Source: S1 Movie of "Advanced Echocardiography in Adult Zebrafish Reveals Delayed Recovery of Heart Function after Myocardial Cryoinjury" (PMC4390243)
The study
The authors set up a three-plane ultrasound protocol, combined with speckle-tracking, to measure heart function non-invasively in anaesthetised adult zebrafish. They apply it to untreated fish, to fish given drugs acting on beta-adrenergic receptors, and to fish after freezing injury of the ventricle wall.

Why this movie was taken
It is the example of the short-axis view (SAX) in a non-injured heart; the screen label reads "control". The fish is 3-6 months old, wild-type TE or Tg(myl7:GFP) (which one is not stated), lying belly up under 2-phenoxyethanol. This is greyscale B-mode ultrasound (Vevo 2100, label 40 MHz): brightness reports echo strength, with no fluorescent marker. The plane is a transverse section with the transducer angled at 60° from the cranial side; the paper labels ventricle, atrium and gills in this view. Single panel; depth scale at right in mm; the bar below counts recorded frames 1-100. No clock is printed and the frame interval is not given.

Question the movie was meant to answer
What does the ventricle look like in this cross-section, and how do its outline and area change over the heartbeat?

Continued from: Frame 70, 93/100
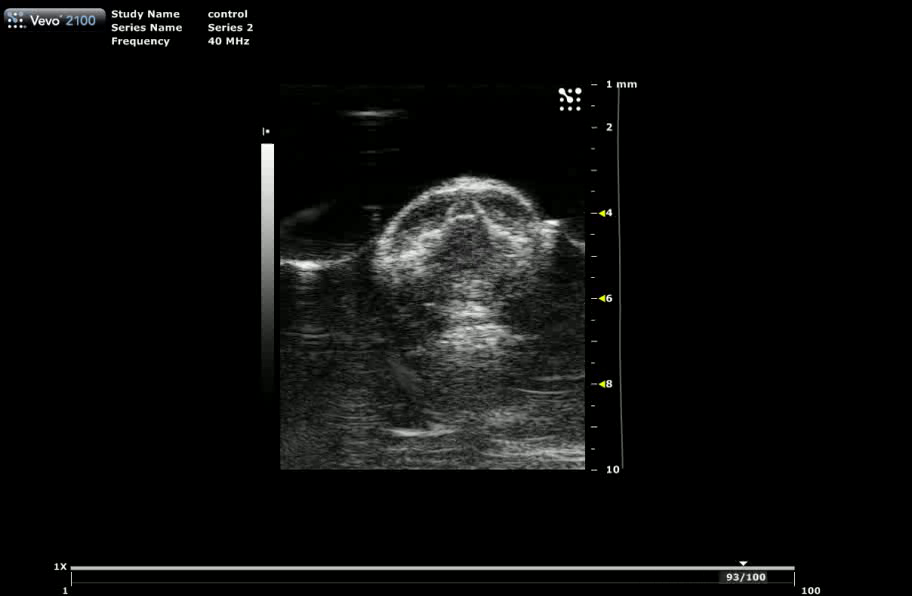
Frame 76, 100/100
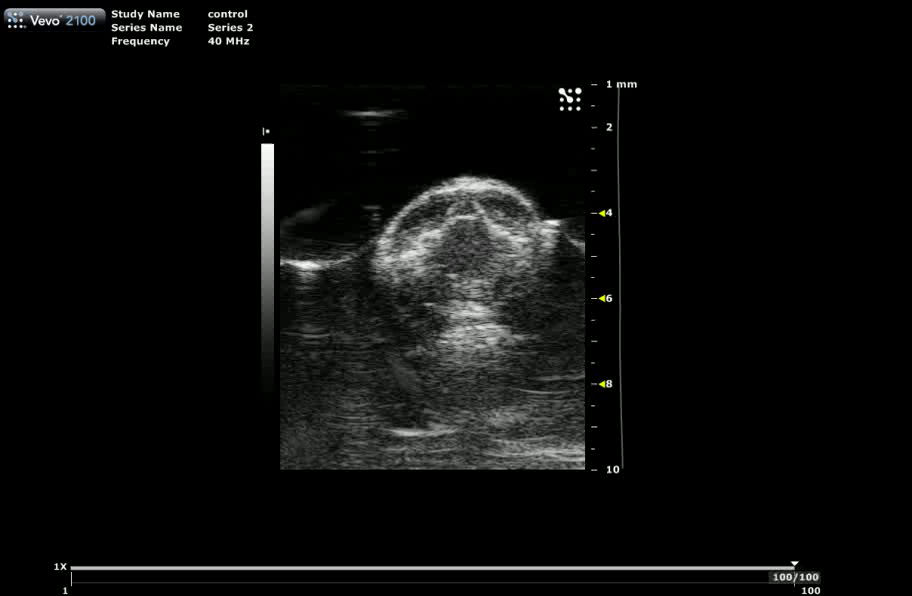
The ventricle is probably contracting as the recording ends, and should be near its smallest size by clock 100. Its ventral border stays a bright, flat cap near 4.1 mm throughout, and the deep echo near 5.5 mm, faded at clock 93, returns by about clock 97. The switch back to a dimmer, slanting border, which ended each earlier cap stage, does not appear before the recording stops, so relaxation has not visibly begun.

With a 22-frame beat, clocks 93 to 100 match about clocks 49 to 56, during which the authors' traced area began to fall; muscle shortening is the likeliest process here too. The dark section nevertheless keeps nearly the same width beneath the tent, and its deep edge remains uncertain near 5.3 to 5.4 mm. The change in its texture at clock 97 coincides with a refresh of the compressed video and need not be blood moving.

The dark region may include spongy wall or neighbouring tissue as well as the traced part. The movie thus supports a recurring beat and its probable phase, but the untraced echoes do not confirm the 44% area change.

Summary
The zebrafish ventricle fills from its single atrium as its muscle relaxes, then shortens to send blood through the bulbus arteriosus to the gills. Its trabeculae form a spongy mesh, so blood probably enters and leaves the spaces between strands as well as the lumen. Here the ventricle lies beneath a motionless chest wall and alternates between two states. Its ventral border, near 4.1 mm, is a bright, flat cap at clocks 5 to 13, 29 to 35, 49 to 57, 71 to 79 and 93 to the end. In between it is a dimmer, slanting line. Caps return after 24, 20, 22 and 22 frames, so a beat takes about 22 recorded frames and the movie holds about four and a half beats.

The authors' trace falls from 0.570 mm² at clock 53 to 0.354 mm², labelled systole, at clock 57, inside the third cap stage; the cap fades one frame later. The cap therefore probably marks contraction, perhaps with the last inflow at its start, and the slanting border marks relaxation and rest. A deep echo near 5.5 mm fades for a few frames around each cap's onset, probably around late filling. Adult zebrafish fill mainly during atrial contraction (PMC5278526). Valves and outflow are not identifiable here.

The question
Partly. The ventricle appears as a small, roughly rounded, speckled section beneath the ventral midline, without a clear boundary between wall and blood. The trace at clocks 53 to 57 gives the only measured outline: it narrows from about 0.9 to 0.77 mm, and its deep border rises from 5.0 to 4.8 mm while the ventral border barely moves. The readout lists 0.632 mm² in diastole and 0.354 mm² in systole, a fractional area change of 44%. At the traced pace contraction would take about 5 frames, a quarter of the beat, but the even steps may be interpolated, so this does not establish contraction speed. The border gives the rhythm of the other beats, not their area. Heart rate cannot be given in beats per minute, because the readout is blank and the frame interval unknown.

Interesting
1. The ventricle's ventral border marks the beat more clearly than its size does. It switches between two states within one or two frames, moving about 0.04 mm toward the chest wall as the cap forms, although a contracting section might be expected to draw inward. The heart may tilt, twist or press against the pericardium, turning the wall square to the beam. I am confident of the switch and unsure of its cause. Simultaneous ECG and Doppler would fix its phase; in the study's Doppler movie of a non-injured heart, a short inflow is followed at once by outflow, then a small second inflow and a pause of about half the beat.

2. The traced ventricle shortens mostly at its deep border, while its ventral border barely moves. The pericardium or chest wall may restrain that side, or the heart may shift through the plane. Confidence is low because the trace may be interpolated. Speckle-tracking of raw frames and three-dimensional imaging could test this.

3. Echoes change with the beat from about 3.9 to 5.6 mm, well beyond the trace's deep edge at 5.0 mm (clock 53) and 4.8 mm (clock 57). The pulsating region may include spongy wall or atrium outside the traced section. The mismatch is moderately secure, its identity uncertain. An inner border is known to be hard to delineate in the trabeculated zebrafish ventricle (PMC5278526). Contrast imaging and matched histology or micro-CT would show which tissue is counted.

